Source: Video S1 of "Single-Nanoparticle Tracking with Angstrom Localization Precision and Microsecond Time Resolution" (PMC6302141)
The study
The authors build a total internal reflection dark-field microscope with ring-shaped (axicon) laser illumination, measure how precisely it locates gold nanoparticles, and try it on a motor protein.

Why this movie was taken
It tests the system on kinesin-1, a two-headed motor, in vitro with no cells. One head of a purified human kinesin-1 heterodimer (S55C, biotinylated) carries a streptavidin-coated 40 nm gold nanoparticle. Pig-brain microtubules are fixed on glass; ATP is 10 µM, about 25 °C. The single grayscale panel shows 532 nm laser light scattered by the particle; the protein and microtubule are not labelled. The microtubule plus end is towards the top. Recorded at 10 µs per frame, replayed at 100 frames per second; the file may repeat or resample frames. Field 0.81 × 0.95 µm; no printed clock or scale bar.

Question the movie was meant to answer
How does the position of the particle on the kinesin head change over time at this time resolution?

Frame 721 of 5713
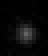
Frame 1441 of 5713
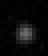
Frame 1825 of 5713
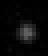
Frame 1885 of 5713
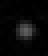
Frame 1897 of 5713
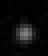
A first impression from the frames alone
Gold fades when it swings right and is brightest on the left, and this handed link travels with the motor. Seen: dim samples (164, 490, 980, 2221, 2869, 3591, 4570) sit or lean right of the track. Bright ones (327, 1143, 1897, 2122, 2209, 5245) sit left. The notes put the mean shifts at about 20 nm right and 14 nm left, with no matching dependence along the track, kept over about 330 nm. Established: other gold-labelling studies place the detached kinesin head to the right and more mobile. Inference: the gold may move sideways and away from the glass on a one-sided arc, because the head is detached or the streptavidin link swivels. A slightly aspherical particle that rotates on its link would also couple brightness to position. A fixed background scatterer is less likely, since its relation to the particle should change along the track. Optics that turn height into apparent sideways shift remain possible. Fades to 30-40% seem too deep for tether lift alone.

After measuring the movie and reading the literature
One gold tag dims rightward, head bound or not
For the single gold particle in this movie, dimmer images lie further right, and this is seen both while the labelled kinesin head is held on the microtubule and while it is loose, so head detachment alone does not explain it; the physical cause is untested and a second particle did not show it.

The tests that would settle the cause cannot be run here: there is no gold fixed to glass, no motor locked in place, no reversed microtubule. The only other movie does not repeat the finding. What follows concerns one particle.

Kinesin-1 walks by releasing one head, passing it by the other and rebinding. The first reader saw the gold on one head dim when it lay right, and suggested a sideways lift, perhaps of the detached head.

The pixel observation is right. Sideways position and brightness correlate at rho -0.63 in 567 frames, against a time-shift maximum of 0.14 and 0.03 for a simulated still emitter. It holds in 6 of 6 sixths of the run. Along the track there is no link in 5 of 6; the last sixth has one, +0.36.

Detachment is not needed for it. The movie matches Fig. 7a sampled every 24th exposure: published bound and unbound periods separate quiet from jittery frames by 6.7 nm, against at most 2.9 nm in 133 shifted mappings. The link is negative in 11 of 12 bound dwells and 13 of 13 unbound periods, rho -0.70 and -0.58 overall. Detachment may add something: unbound frames lie further right and are dimmer on average.

Dim images are also misshapen: taller and with a heavier left skirt in 109 of 113 of the dimmest fifth. Fig. 3e shows one glass-fixed particle as a crescent, and the paper notes irregular gold shapes, so lopsided images need no motor. Yet shape is not the whole story. Among bright, well-shaped frames the link remains (-0.48, n=203), and holding the fitted widths constant leaves -0.60. I infer that the particle rocks on its tether, changing height or orientation as it moves sideways. Which of these, and how much of the sideways shift is real, is untested. Optics peculiar to this field remain possible at about 25%.

Against generality: in Video S2 (30 nm, 50 us) bound rho is -0.09 and unbound +0.37, with the usual right shift but no dimming. Particle size and exposure differ, so this limits the claim without explaining it.

The source reports the right shift on unbinding and plots positions and their scatter; I found no brightness link in the text, Figs. 7, 8, S14 or supplements. The nearest result opened is myosin 5 in iSCAT, where contrast falls as the head detaches sideways, and a smaller change is put down to label reorientation. New here is only one kinesin example, in plain scattering, inside bound dwells.

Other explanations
1. Optics of this field: aberration that turns height or orientation into apparent sideways shift, or a coherent illumination fringe parallel to the track, about 25%. For: single particle, lopsided dim images (109 of 113 dimmest-fifth frames), lopsided fixed particle, not repeated in Video S2. Against: same direction over about 325 nm; link kept in well-shaped frames and with width held constant (-0.60). Only a fixed-gold or reversed-microtubule control decides.

2. Detached head swinging right and up as main cause, about 10%. For: unbound frames lie right of bound ones (+6.9 vs -2.2 nm) and are dimmer on average (85 vs 96), and slightly dimmer at equal position in two of the four position bins compared (102 vs 108, 85 vs 93), so detachment may add to the effect. Against: 11 of 12 bound dwells show the link; at +15 to +30 nm bound frames are dimmer (57, n=15, vs 79); Video S2 moves right without dimming. The +15 to +30 nm bound frames could include brief detachments missed in my windows.

3. Fixed background scatterer, about 5%. It should vary along the run; rho is steady in 6 of 6 sixths.

4. Fit noise, compression, repeated frames, saturation, about 2%. Simulation 0.03; shift null 0.14; no identical neighbours among the decoded frames, though the nine skipped frames between them were not seen; amplitude 99th percentile 148.

The remainder is unassigned.

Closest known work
Nearest, PMC4391024 (opened by keyword): gold on a myosin 5 head in iSCAT. Same: the head moves to one side and contrast falls, read as a lift of about 24 nm; a smaller contrast change is put down to three-dimensional reorientation of the label. Different: interference contrast, and the main change is tied to detachment. Left as new: in one kinesin run in pure dark-field scattering, a brightness-sideways link inside bound dwells.

PMC6115324 (opened by keyword): dark-field brightness of anisotropic gold changes on rotation, tilted dipoles give asymmetric defocused images. Same optical principle; fixed nanourchins, deliberately defocused.

PMC6302141 (source, opened): rightward unbound head; no brightness link found.

PMC12005725 (keyword passages): 40 nm gold on kinesin head; positions and SD only in what I read.

PMC6978368 (keyword passages): 30 nm gold on dynein, same illumination; positions only in what I read.

PMC13507478 (keyword passages): simulated right-side head passage; no optics.

PMC7822951 (abstract only): brightness as height measure in TIR fluorescence.

Isojima 2016 and Mickolajczyk 2015 did not come up in searches and were not read; they could contain brightness data.

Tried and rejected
- My earlier label "artefact" is withdrawn: the link survives in bright, well-shaped frames (-0.48, n=203) and with widths held constant (-0.60), so a purely shape-driven mislocation is not shown.
- "All bound dwells" narrowed to 11 of 12.
- "Dark notch in all quarters" narrowed to 2 of 4.
- "No dependence along the track" narrowed to 5 of 6 sixths.
- Background scatterer and fit noise: see rivals.
- Left-edge erosion: not supported, both edges move.
- Generality: Video S2 negative.
- Bound/unbound windows were read off a published figure and edges trimmed by 3-7 ms, so brief mis-assigned events are possible. One automatic step segmentation merged steps and was not used. Consecutive 10 us exposures are not in the file, so the arc itself could not be traced.

